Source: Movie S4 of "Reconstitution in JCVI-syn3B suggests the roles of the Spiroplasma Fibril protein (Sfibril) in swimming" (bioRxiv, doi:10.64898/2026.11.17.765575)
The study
Spiroplasma are wall-less helical bacteria with an internal ribbon of MreB proteins (SMreBs) and Sfibril. The authors express these Spiroplasma eriocheiris proteins in the minimal synthetic bacterium JCVI-syn3B (syn3) and analyse cell shape and movement to ask what Sfibril does.

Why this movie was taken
It illustrates the measurement of cell body shape. Three pairs of panels, left to right: syn3 expressing SMreB4 and SMreB5 (SMreB45); syn3 expressing both plus Sfibril (SMreB45F); and S. eriocheiris (Spiroplasma). In each pair, left is phase contrast (cells dark) and right is the cell centreline, thinned to a white line by software from the thresholded image. Magenta and yellow dots lie at the two ends of the line, apparently marking the cell poles. From such lines the authors measure contour length and end-to-end distance. Cells are in buffer with 0.5% methyl cellulose according to the motility methods. 30 frames at 30 frames per second, printed clock 0.03 to 1.00 s. Scale bar 5 µm.

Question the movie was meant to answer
How does the shape of the cell body, including end-to-end distance relative to contour length, behave over one second in each of the three strains?

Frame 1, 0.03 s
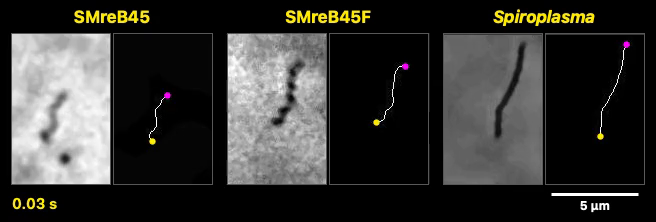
Three wall-less bacteria are being compared, so each cell's shape depends on an internal skeleton pushing and bending a soft membrane. In Spiroplasma, a ribbon of SMreB filaments and Sfibril runs along the cell and holds it in a helix. From other work, the cell swims by switching helix handedness, which sends kinks along the body, and the SMreBs, ATP-hydrolysing actin relatives, probably supply the force. Syn3 is normally roundish, but SMreB4 and SMreB5 together are known to make it helical and motile. The experiment asks what Sfibril adds, perhaps stiffness or coordination along the body. End-to-end distance falls below contour length when a cell bends.

All three cells start elongated. The SMreB45 cell is short and wavy, about 2.8 µm between poles. The SMreB45F cell spans about 3.6 µm and carries regular dark beads roughly 0.7 µm apart, probably successive turns of a helix seen in projection; its centreline smooths over most of them but follows the bent ends. The Spiroplasma cell spans about 5.5 µm and is nearly straight apart from one bend in its lower half. That bend could be a handedness boundary or simple flexing, and its helical turns are not resolved here. One frame cannot show whether any bend is moving.

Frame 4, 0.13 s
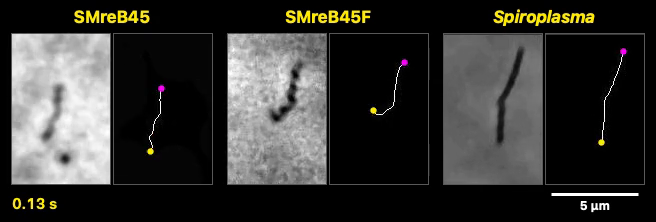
The Spiroplasma cell is now probably swimming: its bend travels along the body while the cell advances the opposite way. The bend sits about 1.5 µm from the lower pole at the start and climbs steadily to about 2.5 µm, roughly 10 µm/s, similar to published kink speeds in swimming Spiroplasma. Both poles meanwhile shift downward by about 0.4 µm. This steady travel favours the moving handedness boundary over simple flexing, though handedness itself is not resolved. End-to-end distance stays near 5.4 µm, since one shallow kink hardly shortens the cell.

The SMreB45F cell flexes mainly at its ends: the lower end curls further while the upper end straightens, so the poles approach to about 3.3 µm with little change in contour. The row of beads persists, suggesting that the helix bends without being lost.

The SMreB45 cell straightens and tilts slightly. Its centreline lengthens to 3.7 µm, but the line overshoots the visible body, so real elongation is doubtful.

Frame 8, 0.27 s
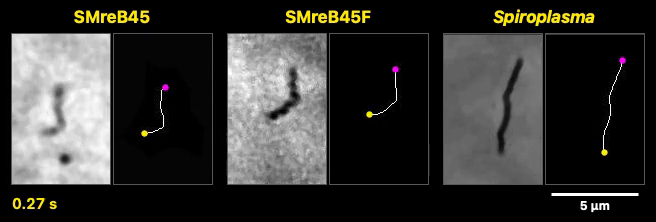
The Spiroplasma cell keeps swimming and sends in a new bend from its leading pole. That bend is first clear about 0.6 µm behind the pole at 0.20 s and reaches about 1.2 µm by now, roughly 10 µm/s, as expected if kinks start at the front. The older bend pauses near 0.20 s, then runs on, averaging about 7 µm/s, to about 3.4 µm from the leading pole. Both poles advance about 0.55 µm, roughly 4 µm/s. In other spiroplasmas a second kink restores the helix and orientation that the first one changed [PMC6244147]; these may be such a pair, although both bend the cell the same way in projection and handedness is not resolved. End-to-end distance stays near 5.4 µm.

The SMreB45 cell folds instead. Its lower end first shows as a dark spot, perhaps tilted toward the viewer, and then swings into a nearly right-angled elbow within about 0.07 s. Pole separation falls to 2.6 µm, then recovers to 2.9 µm as the bent end lies in view.

The SMreB45F cell opens its terminal hook into a straighter arm, and its mid-body elbow, still until 0.20 s, begins to move toward the upper pole: the arm above it shortens from about 2.6 to 1.8 µm. Poles sit about 3 µm apart. Sfibril therefore does not prevent strong bending here; active force and passive flexing cannot yet be separated.

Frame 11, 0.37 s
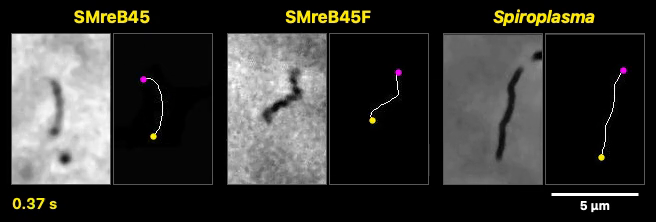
The Spiroplasma cell keeps swimming while both bends run toward its trailing pole, as expected if paired handedness boundaries travel together. The first bend moves from about 3.4 to 4.3 µm from the leading pole and the second from about 1.2 to 1.9 µm, so both travel at 8-9 µm/s and stay over 2 µm apart. Their joint travel in one direction makes passive flexing less likely. The trailing pole advances about 0.55 µm but the leading pole only 0.3 µm, so end-to-end distance dips slightly, to about 5.2 µm. A second Spiroplasma cell enters beside the trailing pole at 0.30 s and stays about 1 µm away.

The SMreB45 cell unfolds: its elbow spreads into a smooth arc within 0.03 s, then straightens. This could be elastic recoil, or the bent body rolling out of view. Its tracked pole separation reaches 3.4 µm, but the hooked upper end of the centreline overshoots the clearly visible body.

The SMreB45F cell drives its elbow steadily toward the upper pole. The arm above the elbow shortens from about 1.8 to 1.3 µm while the arm below lengthens from about 1.9 to 2.4 µm, roughly 5 µm/s. Growth of one arm at the other's expense fits a travelling kink better than a hinge flexing in place. The lower tip also turns, opposite in sense to the elbow, and the poles stay 3.0-3.3 µm apart.

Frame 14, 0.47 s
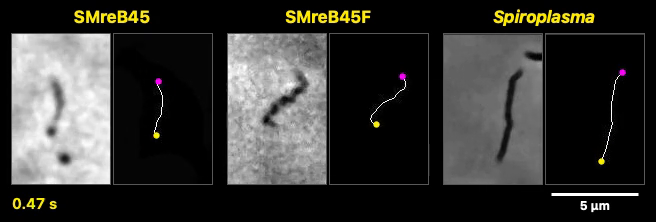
The SMreB45F cell continues to move its elbow toward its upper pole. The short arm above the elbow shrinks from about 1.3 to 0.6 µm while the longer beaded arm grows and the lower tip curls tighter. At roughly 7 µm/s this matches the Spiroplasma bends and fits a travelling kink, although an arm tilting out of view would also look shorter. The poles stay 3.1-3.4 µm apart and the cell makes little headway.

The Spiroplasma cell slows: its poles advance only 0.1-0.25 µm. Its first bend slows to about 4 µm/s as it nears the trailing pole. The second fades about 2.2 µm from the leading pole by 0.40 s, and a bend of opposite sense stands at the same place by 0.43 s. Because the position carries on unbroken, this may be one kink whose plane of bending has turned, since the helix on either side of a kink counter-rotates [PMC8432965]; replacement by a new bend is also possible. The first bend keeps its sense, so the whole cell did not simply roll over. Slower kink travel would give less thrust. End-to-end distance stays near 5.2 µm.

The SMreB45 cell flexes mid-body, taking its poles from 3.3 to 2.9 and back to 3.1 µm. Its contour appears shorter mostly because the overshooting hook disappears. The dark lower end may be tilted toward the viewer.

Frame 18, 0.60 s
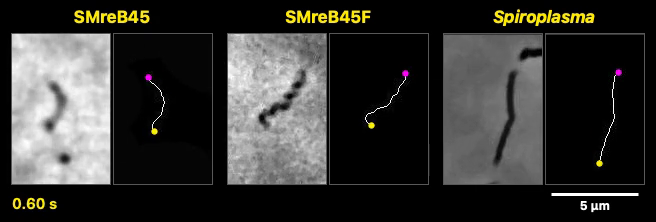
The Spiroplasma cell discharges its first bend at the trailing pole, where the hook shrinks until that end is nearly straight, as expected for a kink reaching the end of the helix. Thrust stays low: the trailing pole makes no headway and the leading pole gains only about 0.1 µm. Yet the mid-body bend still travels, from about 2.3 to 2.8 µm from the leading pole, roughly 4 µm/s, so a kink can move without driving the cell far. The neighbouring Spiroplasma comes within about 0.6 µm of the trailing pole without visible contact. End-to-end distance stays at 5.0-5.4 µm.

The SMreB45F cell loses its upper elbow within about 0.07 s and reveals a long, regularly beaded helix. Pole separation rises from about 3.2 to 3.6-3.8 µm, although the lower hook remains and a new shallow bend forms near mid-body, about 2 µm from the lower pole. The elbow's exit fits a kink running off the pole, but the short arm may simply have swung straight.

The SMreB45 cell folds into a deeper arc around a nearly fixed bend, suggesting local buckling or active bending rather than a travelling kink. Its visible ends approach by about 0.5 µm; the tracked 3.2 µm misses this because the centreline again overshoots the body.

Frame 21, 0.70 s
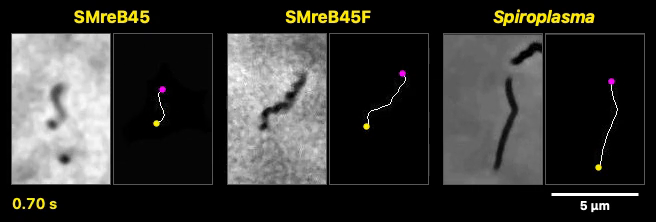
The Spiroplasma cell resumes swimming as its mid-body bend runs faster toward the trailing pole, from about 2.8 to 3.6 µm from the leading pole, roughly 8 µm/s. The leading pole advances 0.25 µm and the trailing pole 0.5 µm, nearly all after 0.63 s. This renewed coupling of bend travel to thrust supports a moving handedness boundary. The sharpening bend pulls the poles from 5.4 to 5.1 µm apart.

The SMreB45 cell turns from a single arc into an S: its bend shifts toward the lower end, then the upper end swings over within 0.03 s. This weakens my earlier picture of a fixed, buckled bend and suggests a travelling wave or a short helix rolling. Its visible ends stay about 2.3-2.6 µm apart; the larger tracked drop partly reflects the overshoot disappearing.

The SMreB45F cell holds its lower hook about 0.6 µm from the lower pole until 0.67 s, then the hook's bend sets off inward, to about 0.9 µm at 0.70 s, so the hook opens into a short arm. The opposite bend near mid-body stays about 2 µm from the lower pole. The poles end about 3.7 µm apart. The uncurling may be the start of a second kink journey rather than simple relaxation.

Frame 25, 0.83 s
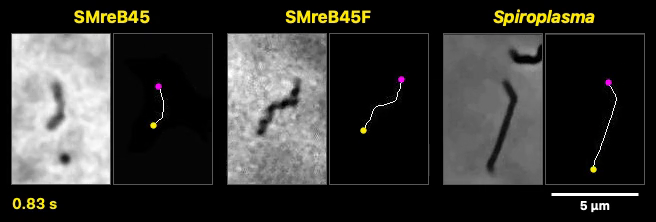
The SMreB45F cell now behaves most like a swimming Spiroplasma. Its two opposite bends travel together toward the upper pole: the lower one moves from about 0.9 to 1.6 µm from the lower pole, roughly 6 µm/s, and the upper one follows the same course about 1.2 µm ahead. Both poles shift about 0.3 µm the opposite way, as paired kinks would produce, although a rolling helix could mimic this. Pole separation stays at 3.4-3.7 µm.

The Spiroplasma cell keeps driving its bend rearward, from about 3.6 to 4.4 µm from the leading pole, about 6 µm/s, while holding its angle. Its leading pole swings sideways more than it advances, so bend travel does not guarantee strong thrust. A slight bend now shows at the leading tip itself. Pole separation stays near 5.1 µm because only a short end is deflected. The neighbouring Spiroplasma changes within 0.03 s from a straight rod to a strongly bent one, so this species can also fold sharply.

The SMreB45 cell loses its upper bend within about 0.07 s, and its dark lower spot then opens into a visible arm, supporting the earlier tilt reading. Its poles end about 2.3 µm apart, and it gains no ground in this interval.

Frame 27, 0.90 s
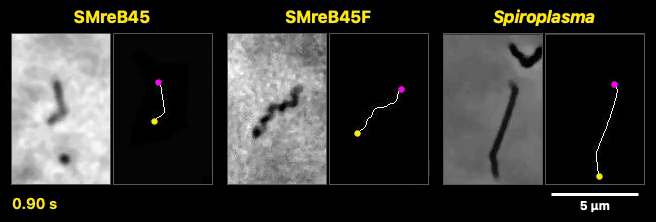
The Spiroplasma cell starts a new bend at its leading pole as the old one runs off the trailing pole, so a fresh handedness boundary is probably replacing the last. The old bend's outer arm shrinks from about 1.1 to 0.3 µm, while the new bend, of opposite sense, moves from about 0.5 to 1.25 µm from the leading pole, both at roughly 11-12 µm/s. The leading pole advances 0.4 µm but the trailing pole only 0.1 µm, so losing the hook stretches the cell from 5.1 to about 5.35 µm.

The SMreB45F cell slides through its two bends, which stay nearly fixed in the medium while both poles move downward by 0.2-0.6 µm. Its upper arm shortens and its lower arm grows, strengthening the paired-kink reading over a rolling helix. Pole separation stays near 3.6 µm.

The SMreB45 cell sharpens its elbow without moving it along the body. A middle segment briefly fades, perhaps by tilting out of focus, and the transient 2.9 µm reading is overshoot; the poles end 2.3 µm apart, unchanged.

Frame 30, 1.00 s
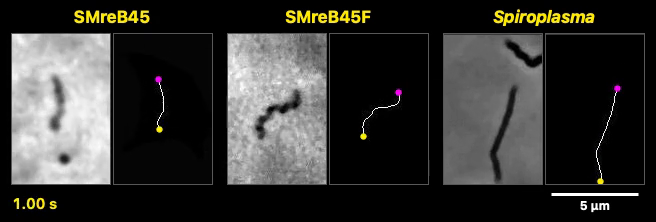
The Spiroplasma cell sheds its old kink and swims with only the new one: the trailing hook straightens by 0.93-0.97 s, and both poles advance about 0.25 µm. The new bend stays nearly fixed in the medium as the body slides past, moving from about 1.3 to 1.6 µm from the leading pole. At roughly 3 µm/s it is much slower than before. End-to-end distance holds near 5.4 µm.

The SMreB45 cell opens its elbow into an arc within 0.03 s, then becomes a shallow S with a dark lower end, perhaps tilted again. Its visible ends separate too, so the rise from about 2.3 to 2.9 µm is largely real. Elastic recoil or rolling could explain this. Over the whole second its body has shifted about 0.8 µm toward its upper pole, past a spot of debris that stays still, by slow propulsion or diffusion.

The SMreB45F cell stops sliding and its lower bend stalls about 2 µm from the lower pole. Its poles draw from 3.6 to about 3.3 µm apart, with the lower end curling in the last frame.

Across the second, Spiroplasma keeps its end-to-end distance most constant, SMreB45F less so, and SMreB45 least. Relative to contour, however, the ends average about 0.97 apart in Spiroplasma but 0.87 in SMreB45F and 0.89 in SMreB45, so this SMreB45F cell is no straighter than its counterpart. One cell per strain cannot show what Sfibril does.

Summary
In Spiroplasma, an internal ribbon shapes a wall-less cell into a helix. From other work, changes of helix handedness start at the front and travel back as kinks, probably powered by the SMreBs. The Spiroplasma cell fits this scheme: its bends ran toward the trailing pole at about 3-12 µm/s while it advanced about 2.6 µm. One bend was already under way at the start, and fresh ones left the leading pole near 0.20 and 0.83 s. The second bend changed its projected sense near 0.43 s without losing its place, perhaps because its plane turned. The cell moved fastest before about 0.4 s, nearly stalled until 0.60 s and resumed near 0.63 s.

The SMreB45F cell kept a beaded, helix-like body but bent strongly. Its elbow, still until 0.20 s, ran to the upper pole at about 7 µm/s and disappeared by 0.57 s. Two opposite bends then travelled the same way from about 0.67 to 0.90 s, as the cell shifted the opposite way, then stalled. Its net shift was about 1.2 µm.

The SMreB45 cell folded, arced and unfolded repeatedly (0.27, 0.60, 0.83 s) without sustained bend travel. It still shifted about 0.8 µm toward its upper pole, which could be weak propulsion or diffusion. Tilting out of focus may explain part of its shape change.

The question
The movie answers partly. Tracked pole separation stayed at 5.0-5.6 µm in Spiroplasma, 2.8-3.8 µm in SMreB45F and 2.0-3.7 µm in SMreB45, so relative variation (about 3, 7 and 13%) fell in the order SMreB45, SMreB45F, Spiroplasma. Part of the SMreB45 variation is centreline error, but the order holds for the visible bodies. End-to-end/contour ratios averaged about 0.97 in Spiroplasma (0.95-0.99), 0.87 in SMreB45F (0.77-0.94) and 0.89 in SMreB45 (0.80-0.98). By this ratio Spiroplasma is clearly the straightest, but SMreB45F is not separated from SMreB45. A low ratio also need not mean a soft cell: in SMreB45F it partly reflects travelling bends, and the neighbouring Spiroplasma that entered at 0.30 s folded sharply after 0.80 s. Centreline overshoot, smoothed helical turns, tilt, unequal cell lengths and one cell per strain prevent a firm conclusion about Sfibril.

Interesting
1. The SMreB45F cell moved bends toward the same pole in both episodes (0.20-0.57 and 0.67-0.90 s), whereas the SMreB45 cell showed no sustained travel. Sfibril may help kinks propagate, and the cell may have a polarity although syn3 expressing Spiroplasma genes lacks the tapered tip [PMC9710875]. Confidence is low to moderate; earlier work found only subtle differences when fibril was added to SMreB4 and SMreB5 [PMC9710875]. Test: track many cells of both strains, resolve handedness in three dimensions, and see whether direction ever reverses.

2. The Spiroplasma cell's thrust varied even while its bend travelled: at 0.47-0.60 s the bend moved at about 4 µm/s with almost no advance, and by 0.83 s the leading pole had swung sideways more than it advanced. Thrust may depend on kink speed, pairing or position, on drag, or on the neighbour about 0.6 µm away. Strong fluctuations in time are known in S. citri [PMC6244147]. Confidence is moderate for the variation, low for the cause. Test: relate kink number, speed and position to swimming speed in isolated cells at several methylcellulose concentrations.

3. The SMreB45F cell kept beads about 0.7 µm apart through strong bending, close to the 0.72 µm pitch reported for syn3 expressing fibril alone [PMC9710875], so local helical pitch may be set separately from whole-body curvature. Confidence is moderate, since beads are only projections. Test: measure pitch against curvature in many cells, and image the filaments by cryo-electron tomography.

